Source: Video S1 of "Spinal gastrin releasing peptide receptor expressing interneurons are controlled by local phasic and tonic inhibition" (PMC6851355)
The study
The authors use patch clamp recording, calcium imaging and gene expression data to ask what inputs regulate GRPR interneurons of the dorsal horn, which are linked to itch.

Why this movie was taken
It belongs to the tests of bath-applied somatostatin (1 µM), a peptide whose sst2A receptor is found mainly on inhibitory dorsal horn interneurons. Adult Grpr-Cre mice were injected in the spinal cord with a Cre-dependent AAV9 virus, so that Grpr-Cre neurons express the calcium sensor GCaMP6f (shown in grey, brighter when calcium rises). Four labelled panels: top, intact spinal cord; bottom, 300 µm coronal slice; left, baseline; right, with somatostatin ("Som"). Widefield imaging under blue LED light, acquired at 2 frames per second. In the protocol, somatostatin reached the chamber 1 min into its recording. The video is on repeat; there is no clock or scale bar, and which part of each recording is shown and the playback speed are not stated.

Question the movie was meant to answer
Does the calcium signal of Grpr-Cre neurons differ between baseline and somatostatin, in intact cord and in slices?

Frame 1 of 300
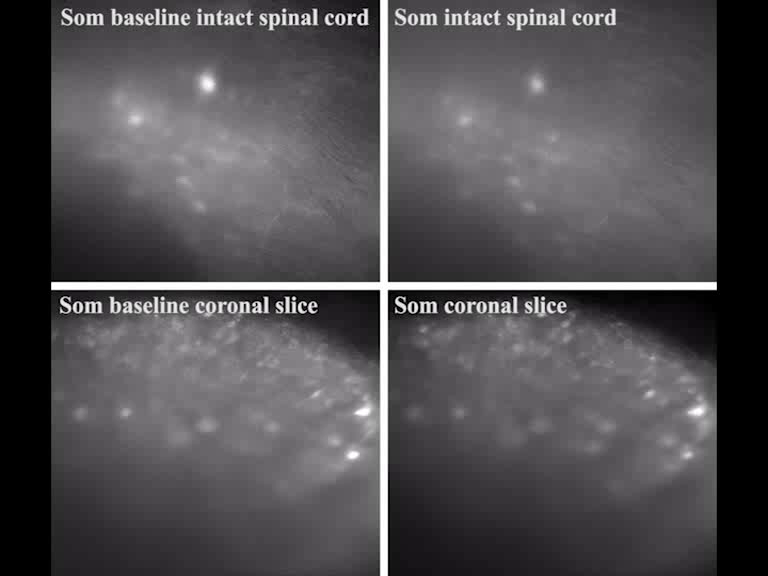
The superficial dorsal horn sorts itch, pain and touch signals arriving from the skin, and its GRPR neurons, known from other work to be mostly excitatory, help pass itch onward. Their firing depends on the balance between excitatory drive and inhibition from neighbouring GABA and glycine interneurons. Somatostatin tests that balance: sst2A is Gi-coupled and generally hyperpolarises the cells carrying it. If those inhibitory cells tonically restrain GRPR neurons, silencing them should let GRPR neurons fire, admit calcium and brighten GCaMP6f. The intact cord preserves connections along its length that a 300 µm slice cuts.

At this moment, Grpr-Cre neurons show uneven GCaMP6f signal. In the slice, many small cell bodies and processes crowd beneath the dorsal surface, with a few very bright cells near one edge and sparser somata deeper. In the intact cord, only a few somata stand out from haze, probably because tissue scatters light from deeper cells. The same cells are recognisable in baseline and somatostatin panels, so each can serve as its own control. Several look dimmer in the somatostatin panels, but bleaching could explain that, and the peptide may not yet have arrived. One frame cannot separate high calcium from strong sensor expression; activity must appear as change over time.

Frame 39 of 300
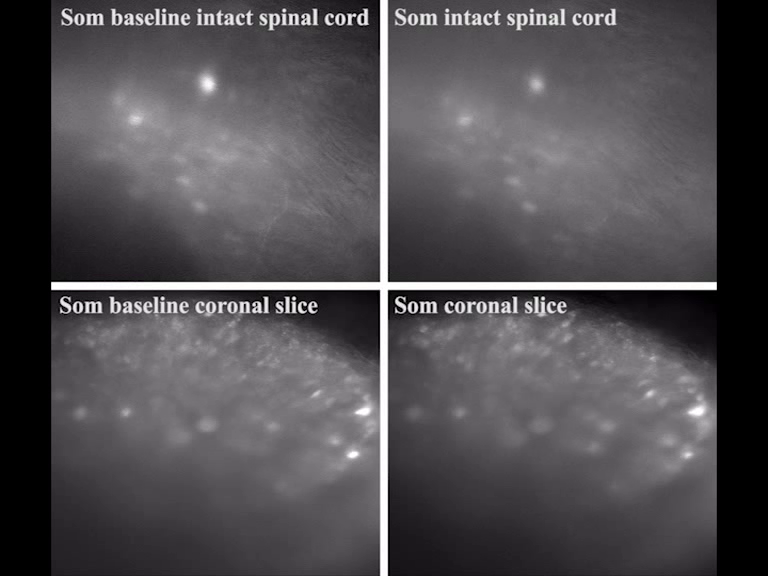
Most Grpr-Cre neurons hold a steady calcium level over this interval, but one superficial soma in the somatostatin slice is already active. It brightens in small waves and then falls back almost to where it began, as expected if short bouts of firing admit calcium that pumps then clear. Its counterpart in the baseline slice stays level. The bright edge cells and deeper cells keep nearly the same GCaMP6f signal; the crisper slice texture is better video encoding, not rising calcium.

Two weaker events are less specific to the peptide. In the intact cord under somatostatin, a small central soma fades gradually into the haze, probably the tail of an earlier transient; the same soma is visible at baseline and does not change. In the baseline slice, a soma cut by the border of the view brightens slightly and dims, so small fluctuations also occur without somatostatin.

There is no sign yet of population-wide disinhibition, and the peptide may not have arrived. Constant brightness is compatible with quiet cells, but also with firing too sparse to register in this widefield signal.

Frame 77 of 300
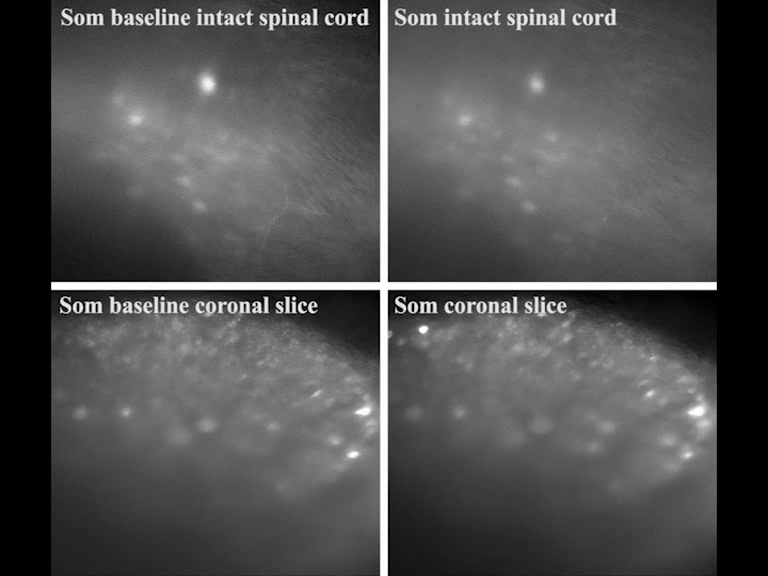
A few Grpr-Cre neurons now raise their calcium strongly, and only in the somatostatin recordings. In the slice, the superficial soma that had fluctuated climbs through several small waves and then jumps to rival the brightest cells at the edge. Two neighbours brighten more slowly and weakly: one cut by the border of the view and, just beside it, a second that had been almost invisible. In the intact cord, the small central soma that had faded re-emerges from the haze. The same sites at baseline, and most other cells, stay steady.

GCaMP6f follows calcium quickly, so the slice cell's stepped climb suggests repeated firing, with voltage-gated channels admitting calcium faster than pumps clear it. That fits disinhibition: if sst2A-bearing interneurons hyperpolarise, their GRPR targets lose inhibition. Scattered responders could mean that neurons differ in inhibitory input or excitatory drive. Spontaneous activity remains possible. Calcium overload in a cell damaged by slicing is less likely, because this soma's smaller rises have already reversed.

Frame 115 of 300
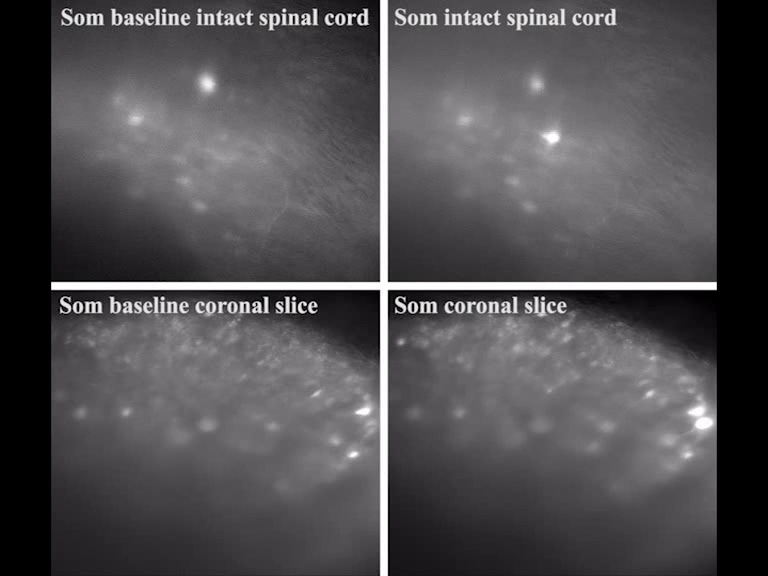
Individual Grpr-Cre neurons are now taking turns to admit calcium under somatostatin, while neither baseline recording shows a clear transient. In the slice, the superficial soma that had flared dims quickly to below its starting level, so its pumps and exchangers still clear calcium, which argues against lethal overload. The neighbour cut by the border also falls, while the one beside it keeps brightening modestly. A large soma beside the brightest edge cells jumps to near saturation and stays high, probably through sustained firing. Deeper in the superficial field, an elongated neuron or dendrite lights up abruptly as a bright spot with a thin streak, then starts a much slower decline.

In the intact cord, the small central soma climbs slowly, then surges to outshine every neighbour, with a short pointed extension that may be a proximal dendrite. A slow ramp before a surge suggests sparse spikes giving way to a burst as depolarisation builds.

These staggered onsets suggest that lifted inhibition lets each neuron fire on its own excitatory drive, rather than synchronising the population. Disinhibition remains an inference, because inhibitory cells are unlabelled and peptide timing is unknown.

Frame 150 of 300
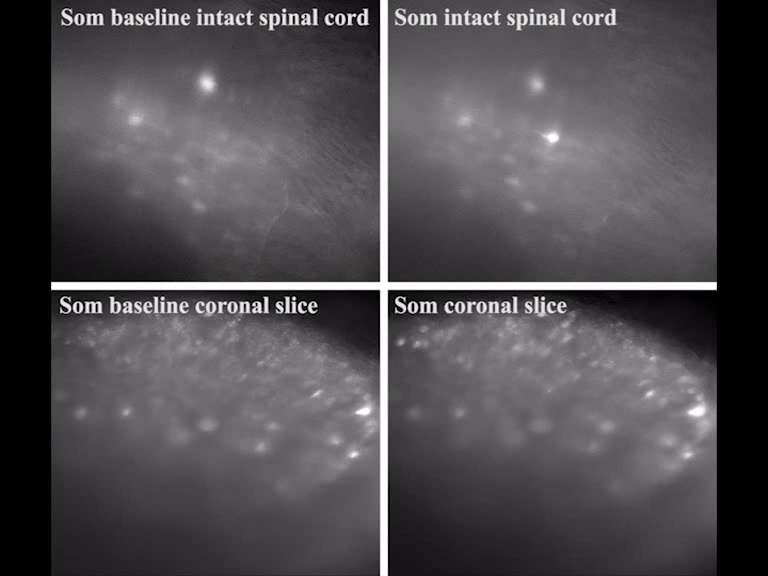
Calcium keeps shifting between individual Grpr-Cre neurons, and one now fires strongly without somatostatin. In the baseline slice, a deeper soma lost in the haze until now lights up abruptly at the end, while its counterpart in the somatostatin panel stays faint. These neurons therefore have some drive of their own, so single transients under the peptide cannot be credited to it; the evidence must be how many cells respond and how often.

Under somatostatin, the large soma beside the bright edge cells stays near saturation briefly, then shrinks back almost to its earlier faintness. Its glow was thus calcium rather than strong sensor expression, and the fall probably marks the end of a burst, with extrusion and uptake outpacing entry. Away from that edge, the neighbour of the first responder waxes and wanes, and a second superficial soma beside it brightens at the end. The elongated neuron fades only slowly.

The intact cord's central neuron remains high but eases down smoothly from its peak, still showing a thin process that is probably a dendrite. Continued firing probably sustains it, since GCaMP6f would otherwise decay within seconds, and the smooth decline suggests that firing is slowing or calcium handling is adapting.

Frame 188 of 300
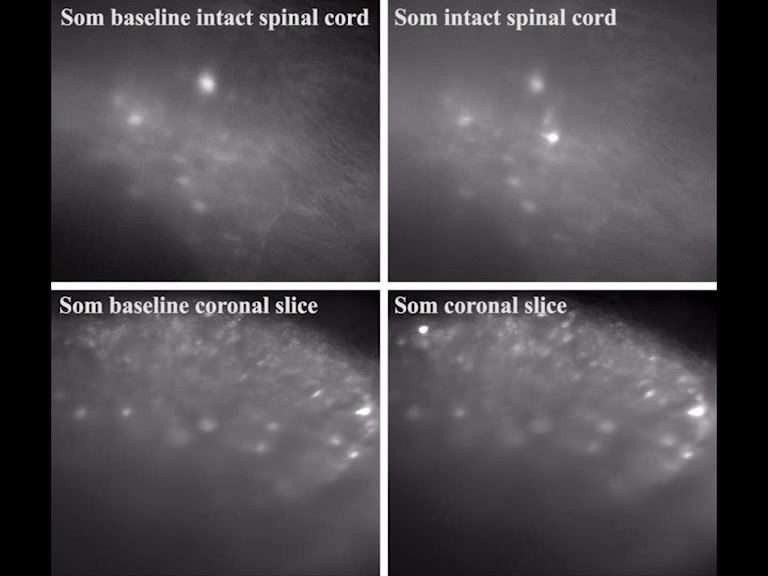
Under somatostatin, individual Grpr-Cre neurons are firing in repeated bouts. In the slice, the first responder flickers up briefly, falls back, then jumps near saturation at the end, its second large burst. A jump that abrupt suggests a burst of spikes opening voltage-gated channels. Its neighbour near the border rises and falls several times, as expected if calcium is cleared between bouts. The second superficial soma has already dimmed, and the elongated neuron, after its slow decline, drops back to rest, so its long signal was also reversible.

In the intact cord, the central neuron stays high without interruption. Just beside it, a blurred, elongated signal emerges and then holds while that soma stays almost constant. This separate timing favours a second, deeper neuron, though a dendrite of the first remains possible.

The deeper soma that fired in the baseline slice dims partway, and baseline shows no comparable new responder. The contrast fits disinhibition, but the responders remain few.

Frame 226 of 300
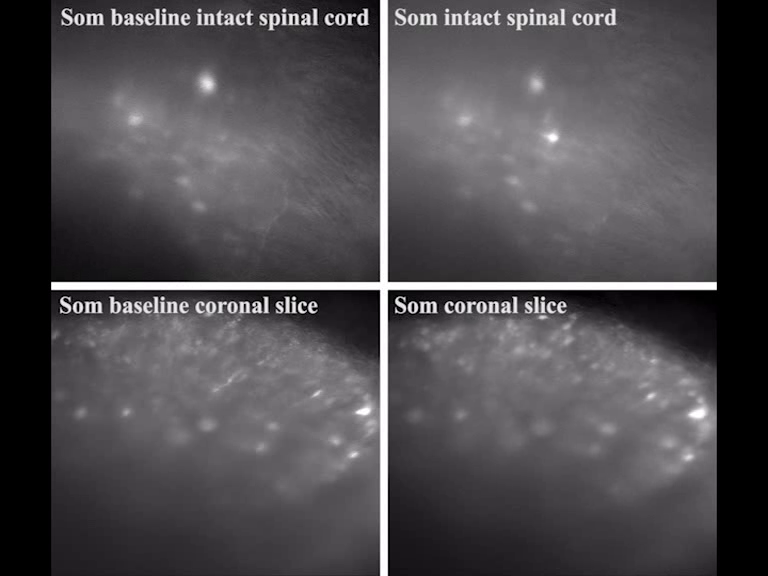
A burst in one Grpr-Cre neuron ends under somatostatin while another neuron becomes active without it. In the somatostatin slice, the first responder holds near saturation for much of the interval, then fades quickly into its surroundings, before the slice shifts slightly in view. The plateau probably reflects sustained firing, and the rapid fall shows that the cell can still clear its calcium once entry slows.

In the baseline slice, calcium rises abruptly late in the interval in an elongated neuron and lights up thin, forked processes, probably dendrites. Spikes invading the dendrites could open voltage-gated channels there, though synaptic input could also contribute. This is the site that lit up earlier in the somatostatin recording, so the same neuron fires in both conditions. A soma cut by the border is also starting to brighten. Such baseline activity weakens the contrast noted earlier, so disinhibition would have to raise existing activity rather than create it.

In the intact cord, the central neuron stays high under somatostatin while the blurred signal beside it reaches its peak and then fades, again favouring a separate cell. Baseline there remains steady.

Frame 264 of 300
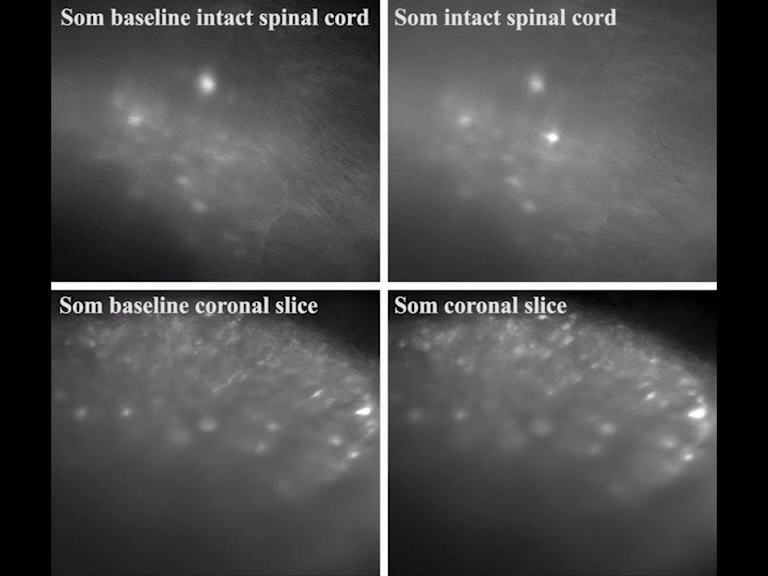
One Grpr-Cre neuron completes a large calcium cycle under somatostatin, while another surges without it. In the somatostatin slice, the first responder's neighbour, which had been waxing and waning, climbs from faint to near saturation, holds there, then falls back almost to its starting level. The first responder stays quiet meanwhile, so these are two neurons bursting in turn. The plateau probably reflects sustained firing with calcium entry outpacing removal, and the quick fall marks the end of that burst. Reversibility again argues against injury.

In the baseline slice, the soma cut by the border brightens strongly and then drops sharply back, a third spontaneous event. The same cell had brightened earlier under somatostatin. The elongated neuron and its processes dim gradually at baseline, while the same neuron under somatostatin lights up a second time late in the interval.

In the intact cord, the central neuron stays high with somatostatin after its blurred neighbour has nearly merged into the haze, strengthening the two-cell reading. Baseline there is unchanged. Somatostatin still coincides with larger bursts, but in few cells.

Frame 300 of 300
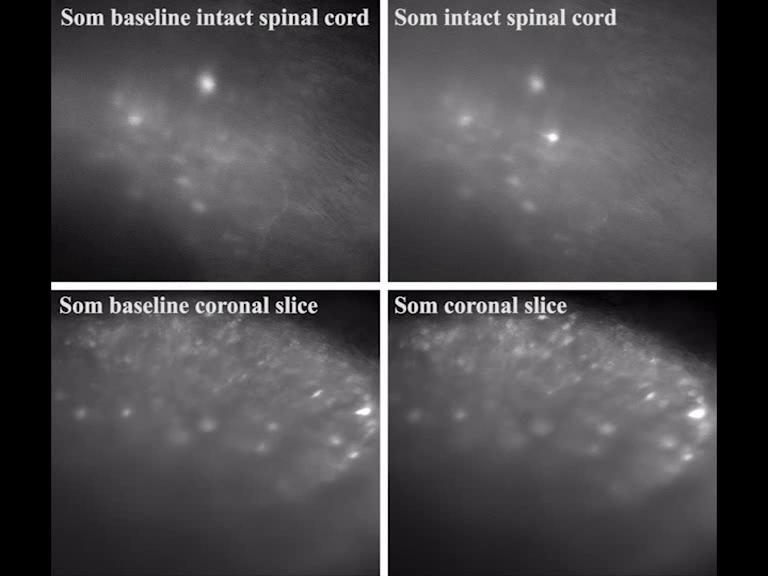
The Grpr-Cre population ends mostly quiet, with no new large burst in any recording. In the baseline slice, the elongated neuron and its processes fade further, almost into the surrounding haze, so calcium is being cleared after its spontaneous event. In the somatostatin slice the same neuron stays moderately raised, while the superficial bursting cells and the bright edge cells remain settled. One bright edge cell of the baseline slice has slowly lost about half its excess over the haze since the start, more than its neighbours; that could be falling resting calcium or selective loss of sensor signal, not a burst.

The exception is the intact cord's central neuron under somatostatin, which remains bright to the end, while the same soma at baseline stays faint and steady. Continued firing is still the likeliest cause, but because this cell has only eased down slowly without recovering to rest, prolonged depolarisation or impaired calcium clearance cannot be excluded, unlike in the slice cells that recovered.

Overall, somatostatin accompanies more and larger calcium events, in scattered neurons rather than the whole population. That is compatible with disinhibition, but proof would need counts across animals and recordings of the inhibitory input itself.

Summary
GRPR neurons of the dorsal horn help pass itch onward, and their firing depends on excitatory drive set against local inhibition. If somatostatin silences inhibitory cells through sst2A, GRPR neurons should fire more and brighten GCaMP6f. Times here are frame numbers, because playback speed is unknown.

Most Grpr-Cre neurons held steady throughout. With somatostatin, one superficial slice neuron fluctuated from the start, flared around 77 and again around 185–212, recovering each time. Its neighbour waxed and waned from about 60, then burst around 240–255. A large soma near the edge surged around 90–130, a border cell rose around 45–95, another superficial soma flashed at 150, and an elongated neuron was active around 85–185 and again after 255. In the somatostatin intact cord, one central neuron surged by 115 and stayed high to 300, easing down slowly; a blurred neighbour rose at about 165, peaked near 200 and faded. The baseline slice had three clear spontaneous events: a deeper soma from about 147, the elongated neuron from 220 and the border cell around 240. Baseline cord stayed quiet. The events were staggered, never synchronous across the population.

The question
Partly. In these recordings calcium activity does differ: somatostatin accompanies more and larger events in both preparations. In the slice, six neurons respond, three of them near saturation and some repeatedly, against three weaker events at baseline. Two of those three baseline neurons also fire under somatostatin. In intact cord, the central neuron is bright at frames 150, 226 and 300, while the same soma at baseline stays faint and steady.

The difference rests on few cells, one example per condition, unknown peptide timing and no washout. Baseline activity shows that somatostatin is not required for firing, and the study's companion movie of spontaneous activity shows repeated bursts in another coronal slice. The movie fits disinhibition, but it does not show inhibitory neurons or prove the mechanism. In other work, somatostatin hyperpolarises sst2A-bearing inhibitory interneurons, and the analogue octreotide given spinally makes mice scratch [PMC4022838].

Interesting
First, several slice responders lie close together in the superficial dorsal horn, and two of them burst in turn. They may share an inhibitory neuron or an excitatory input, or the cluster may simply reflect dense labelling. Confidence is low; mapping responders across slices and paired recording from inhibitory cells would test it.

Second, the intact cord's central neuron stayed high for more than half the movie, while the large slice bursts ended. Connections preserved in the cord could sustain firing, but poor calcium clearance is an alternative. The difference is clear here, though its cause is uncertain; cell-attached recording during imaging, followed by washout or glutamate receptor block, would separate these.

Third, some responders were nearly invisible at rest, whereas the brightest edge cells showed no bursts; one at baseline only lost signal slowly. Resting brightness may therefore report sensor level or cell health rather than excitability, and quiet cells may be missed in counts. Confidence is moderate; a calcium-independent red marker and a closing high-potassium stimulus would reveal all viable cells.

